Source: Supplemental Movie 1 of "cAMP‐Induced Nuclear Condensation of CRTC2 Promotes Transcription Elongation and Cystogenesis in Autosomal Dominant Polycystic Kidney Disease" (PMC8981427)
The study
The authors ask how cAMP signalling is linked to gene activation through CRTC2, and whether physical properties of the CRTC2 protein matter for this. They work with purified protein, cultured cells, and mouse and human kidney tissue.

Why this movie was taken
It is an optogenetic test in living human 293T cells. The cells were transfected about one day earlier with the predicted intrinsically disordered region (IDR) of wild-type CRTC2 fused to mCherry and CRY2, a plant protein that self-associates in blue light. Red is mCherry and shows where the fusion protein is. Blue light (488 nm laser) was given for 6 s every 6 s while mCherry was recorded on a confocal microscope with a 63x oil objective. A companion movie uses an IDR with its conserved arginines changed to alanine. Single panel; no clock or scale bar is visible, and the total duration and exact frame interval are not clearly stated.

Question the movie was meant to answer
Does the distribution of the wild-type CRTC2 IDR fusion protein change during blue light stimulation, and if so how, where and when?

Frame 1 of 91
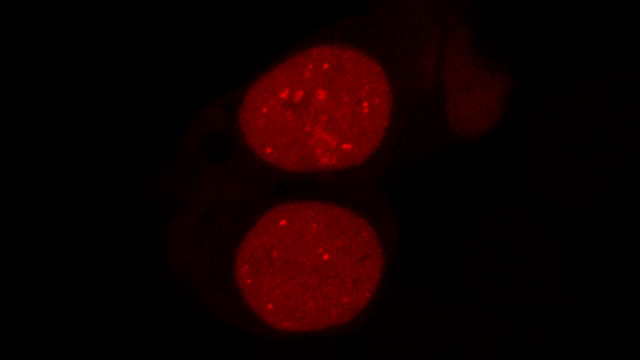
CRTC2 carries cAMP signals to genes. In unstimulated cells it is known to be phosphorylated by SIK kinases and held in the cytoplasm by 14-3-3 proteins; cAMP, through PKA, restrains the SIKs, so CRTC2 is dephosphorylated, enters the nucleus and joins CREB on target promoters. This experiment bypasses that switch. The 293T cells express only the disordered region of CRTC2, tagged with mCherry and joined to CRY2, which oligomerises within seconds of blue light. CRY2 links the chains into multivalent clusters, so the test is whether weak contacts between CRTC2 IDRs then let the protein condense.

At the start, the fusion protein is overwhelmingly nuclear in two strongly expressing cells, with only faint mCherry in their cytoplasm; a dimmer neighbour probably took up less plasmid. Most of the protein is dispersed through the nucleoplasm, but both nuclei already hold a few small foci, and the upper one also has larger, irregular bodies and a diffuse enriched patch. The protein is therefore not uniform at baseline. These foci may reflect high expression, binding to existing nuclear structures, or CRY2 activation by stray light or the first pulse. Light-induced assembly must show as new or growing foci beyond this set, ideally with depletion of the dispersed pool.

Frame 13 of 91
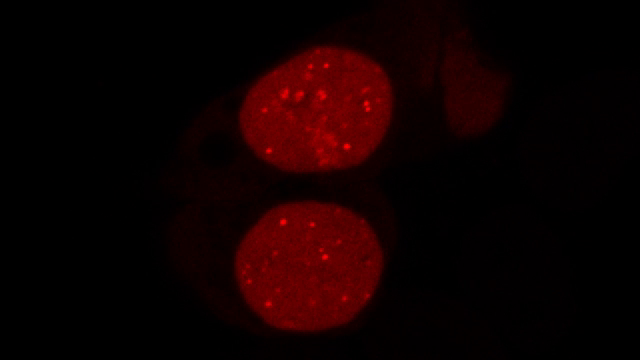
The CRTC2 IDR fusion is beginning to gather into more compact nuclear foci, probably because light-activated CRY2 raises its valency so that weak IDR contacts can hold chains together. In the lower nucleus, previously faint spots become distinct and a few new small ones appear, several near the nuclear edge. In the upper nucleus, several existing foci sharpen, and an elongated body becomes a compact, round spot. This could be two touching foci fusing, or one relaxing under surface tension as a liquid would, but rotation or a small focal shift could look the same.

The changes come only late in the interval. The earlier frames seem to repeat one image, so they do not establish a biological lag. The larger irregular bodies persist, suggesting a more stable association or an underlying nuclear structure. The nucleoplasm is not clearly depleted and no lasting cytoplasmic foci form, so most protein remains dispersed and assembly is modest so far.

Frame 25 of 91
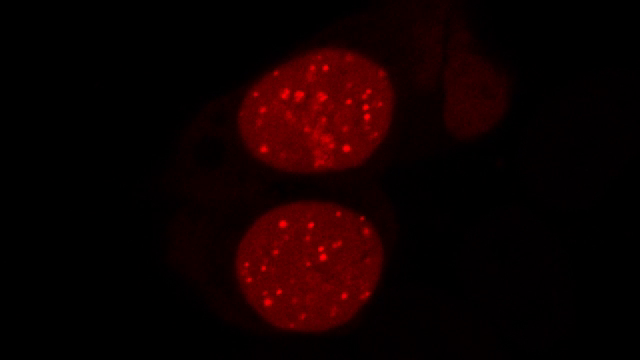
The CRTC2 IDR fusion is now clearly condensing in both strongly expressing nuclei. New foci appear at scattered sites, several near the nuclear edge, and many earlier ones enlarge and brighten, with the strongest gain late in the interval. Because both nuclei gain foci while keeping nearly the same outlines, a focal shift is an unlikely explanation. Most foci strengthen roughly in place, so they probably grow by capturing dispersed chains as CRY2 activation persists, rather than mainly by colliding. The nucleoplasm between them looks slightly dimmer, which fits that transfer, although bleaching could contribute.

In the upper nucleus, a nearly touching pair moves apart instead of fusing, perhaps because surrounding chromatin constrains it. The irregular bodies and diffuse patch also become more intense and granular, so they are apparently recruiting fusion protein too. The dim neighbour and the protein-poor cytoplasm form no clear lasting foci, suggesting that assembly needs a threshold concentration.

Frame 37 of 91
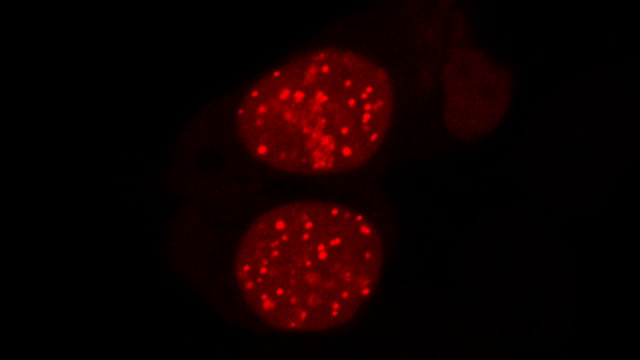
The CRTC2 IDR fusion keeps moving from the dispersed nuclear pool into condensates, now steadily rather than in a burst. In both strongly expressing nuclei, established foci enlarge and faint ones become distinct, including several near the nuclear edge, while the nucleoplasm between them loses about 14% of its signal. The dim neighbour stays almost level, so bleaching explains little of that loss. Dispersed protein is being recruited, probably as repeated light pulses keep CRY2 oligomerised.

Growth still dominates over fusion. In the lower nucleus, a touching pair stays two-lobed and another pair forms a short bar without rounding up, so coalescence is slow, perhaps because chromatin restrains the foci or they are viscous or gel-like.

The upper nucleus's patch, which already reached the nuclear edge, intensifies into a granular mesh and extends inward as a band toward the large irregular bodies. In the lower nucleus, a few broad, diffuse round bodies also emerge. These shapes suggest that some protein is loading onto existing nuclear structures, though their identity is unknown. The dim neighbour still forms no clear foci, as a concentration threshold would predict.

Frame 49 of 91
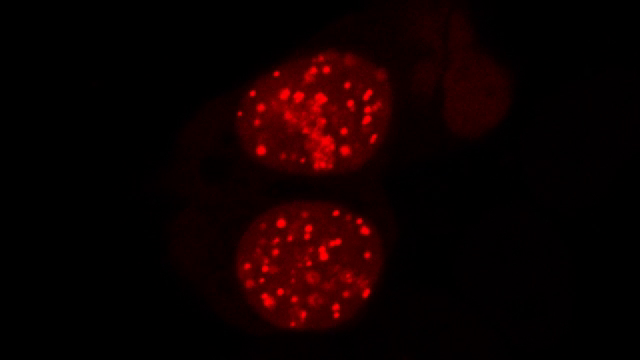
The condensates of CRTC2 IDR fusion are still growing, but the balance is shifting from forming new foci toward enlarging existing ones and bringing neighbours into contact. Few new foci appear; one faint spot beside the upper nucleus's mesh becomes distinct late in the interval. The dispersed pool falls by another 14% or so while the dim neighbour loses only about 5%, so most of the drop is recruitment, with a smaller part from bleaching or focus.

Near the edge of the upper nucleus, two adjacent foci abut so closely that they look like one elongated body, and the notch in the lower nucleus's touching pair becomes shallower. Neither rounds up, and the short bar also persists. This is contact or overlap at the limit of resolution rather than demonstrated fusion; if material is being shared, relaxation is slow, probably because the condensates are viscous or chromatin confines them.

The upper mesh brightens along the same band that links the nuclear edge to the irregular bodies, supporting loading onto a persistent scaffold. Some of the lower nucleus's diffuse round bodies now look ring-like, with a dimmer centre, as protein coating a structure or a hollow body might. The dim neighbour's protein remains dispersed, still consistent with a concentration threshold.

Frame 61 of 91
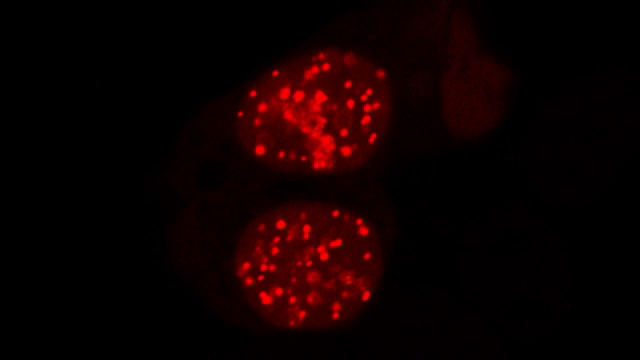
The CRTC2 IDR fusion is still being captured by existing condensates, but contact between them does not commit them to fuse. Near the edge of the upper nucleus, the elongated body resolves into two foci, and a notch reopens between the touching pair in the lower nucleus. Both pairs were therefore probably abutting or overlapping in projection. Another pair in the lower nucleus draws together while the short bar persists, so neighbours jostle, probably with the surrounding chromatin, without rounding up as a fluid droplet would.

Recruitment continues as a diffuse spot at the upper nucleus's edge starts to tighten into a focus, and the central mesh fills in. Two lower foci blur into diffuse patches while others sharpen, which could be partial dissolution or movement through the focal plane.

The nucleoplasm loses about another 12% of its signal. The focus-free neighbour dims by only about 4%, so bleaching or focus accounts for a minor part of that loss.

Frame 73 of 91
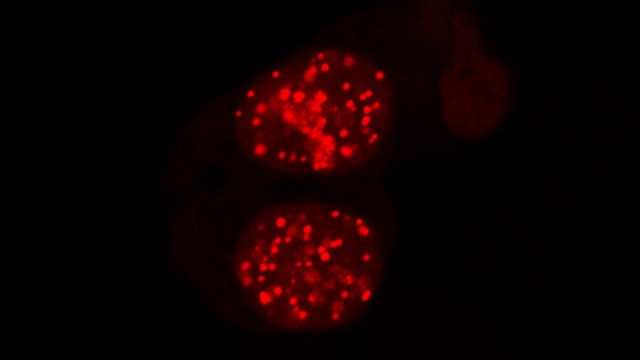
The number of condensates is levelling off, but the CRTC2 IDR fusion is still moving into them, more slowly. In the upper nucleus, the spot near the edge finishes tightening into a focus, and the mesh fills in without changing its overall shape. In the lower nucleus, a focus that had blurred into a diffuse patch becomes sharp again, so it had probably left the focal plane rather than dissolved.

Joining remains uneven. A two-lobed body near the lower nucleus's edge becomes a compact, rounder spot, the best candidate so far for coalescence, although overlap in depth could look similar. Meanwhile the short bar persists, and the upper nucleus's pair that had just separated draws back into one bar without rounding. Viscosity or chromatin confinement probably slows relaxation.

Several ring-like bodies in the lower nucleus turn into filled patches, perhaps because they shift in depth. The dispersed pool falls by about 6% while the dim neighbour does not dim further and stays focus-free, so recruitment explains this darkening better than bleaching does.

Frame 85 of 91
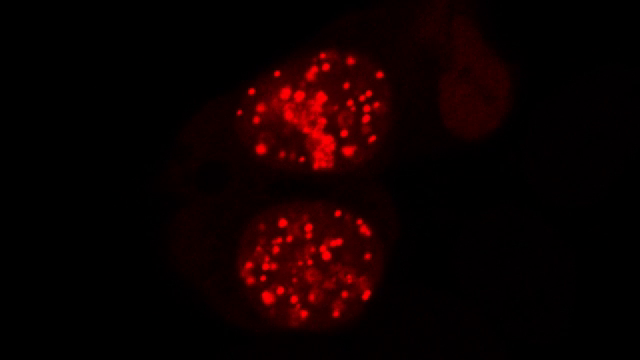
The CRTC2 IDR condensates now keep almost the same number and arrangement, but they have not stopped collecting protein. Under continued light, the dispersed pool falls by another 8-9% and the upper nucleus's mesh brightens, while the dim neighbour stays level, so this is continued recruitment into existing sites rather than bleaching. A diffuse spot near the upper nucleus's edge tightens into a focus, while two of the small foci beside the mesh fade. Because ring-like outlines also reappear in both nuclei, a slight depth shift could explain both of those changes, as could exchange of protein.

Contacts remain mostly reversible. The upper nucleus's bar separates into two foci for the second time, and a previously round body at another part of the lower nucleus's edge stretches out. The older short bar still does not round up. The body that had rounded up in the lower nucleus stays compact, so it remains the best candidate for coalescence. Chromatin may hold most condensates apart, or they may be gel-like.

The dim neighbour remains focus-free, consistent with a concentration threshold.

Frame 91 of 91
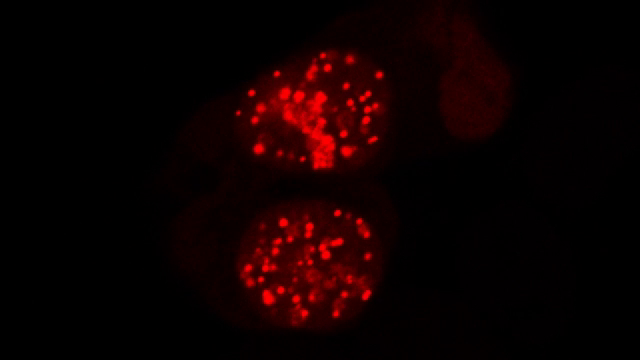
The CRTC2 IDR condensates hold their arrangement while a little more protein leaves the dispersed pool. Nearly every focus and the upper nucleus's mesh persist in place, with only slight jostling and no clear new assembly. In the lower nucleus, the compact body that had looked like a coalesced droplet lengthens again, and the stretched body at another part of the edge loses signal from its upper part. Neither is good evidence for fusion or dissolution. The dim neighbour stays level, so the last small loss of nucleoplasmic signal is more likely recruitment or a depth shift than bleaching.

Over the movie, the wild-type IDR fusion has gone from mostly dispersed, with a few foci, to dozens of nuclear condensates, mainly by recruitment in place and only in the two strongly expressing cells. Their dispersed pool has fallen by about half, against only about 6% in the dim neighbour. That supports light-triggered, probably concentration-dependent condensation that has slowed but not clearly finished. Slow relaxation leaves open whether the condensates are liquid or gel-like, and without CRY2-only cells here, the IDR's own contribution cannot be fully separated from CRY2 clustering.

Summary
CRY2 oligomerises under blue light, raising the valency of the CRTC2 IDR so that weak contacts can hold chains in condensates. There is no clock, so times are frame numbers; the first nine frames repeat one image, so the onset lag is unknown. At frame 1, the fusion protein is mostly dispersed in two strongly expressing nuclei, which already hold a few foci and, in the upper nucleus, irregular bodies and an enriched patch. Foci sharpen by frame 13, new ones are clear in both nuclei by frame 25, and most sites are established by frame 37. After that, growth in place outweighs new assembly. The patch becomes a persistent mesh extending toward the irregular bodies. The dispersed pool falls by about half by frame 91, while a dim neighbour loses only about 6% and never forms clear foci. One touching pair joins and separates twice, and the best candidate for coalescence lengthens again at the end, so fusion is not established. Number and arrangement level off by about frame 61, but recruitment continues, more slowly, to the end. Viscosity, gel-like material or chromatin confinement could explain the slow relaxation.

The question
Yes: the wild-type IDR fusion redistributes from mostly dispersed nuclear protein into dozens of foci and a mesh. This occurs in both strongly expressing nuclei, including near the nuclear edge, but not lastingly in the cytoplasm or the dim neighbour. It is modest at frame 13, clear at 25, strong at 49 and still increasing slowly at 91. Brightening condensates, a halved dispersed pool and a nearly steady neighbour show recruitment; bleaching can explain only a small part of the darkening.

The cause is only partly answered. In the companion movie, the arginine-mutant nucleus, of broadly similar mCherry brightness, forms no clear condensates and its dispersed signal stays level, which supports a need for the conserved arginines, though it is one nucleus and display scaling may differ. In other work in HEK293T cells, mCherry-CRY2 alone stayed diffuse (PMC13604679). Baseline foci and the lack of dark and CRY2-only controls here still limit the claim. Reversibility was not tested.

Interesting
1. The dispersed signal in the condensing nuclei falls towards that of the focus-free neighbour but has not levelled off by frame 91. This could reflect a saturation concentration, above which extra protein condenses. CRY2 could itself contribute, since its light-induced oligomerisation rises with concentration in cells (PMC12661439). Confidence is moderate to low, with only three cells and some out-of-focus light. Test by measuring dispersed and condensed protein across many expression levels, with the mutant and CRY2 alone.

2. The upper nucleus's mesh grows where an enriched patch already existed, and ring-like bodies form in the lower nucleus. The fusion may load onto or around nuclear structures, possibly nucleoli or particular chromatin. The companion mutant nucleus has dark, nucleolus-like voids that neither strongly expressing wild-type nucleus clearly shows, so the arginines might help the fusion enter such structures. The association with a persistent site is fairly secure; its identity is a guess. Test by co-imaging nucleolar, speckle, DNA and CREB markers in three dimensions.

3. Foci touch and separate without lasting rounding. Chromatin may hold them apart, as simulations predict for nucleoli (PMC8613291), or they may be gel-like. Confidence is moderate, since overlap in depth can mimic contact. Test with fast volumetric imaging, photobleaching recovery, altered chromatin compaction and light withdrawal.

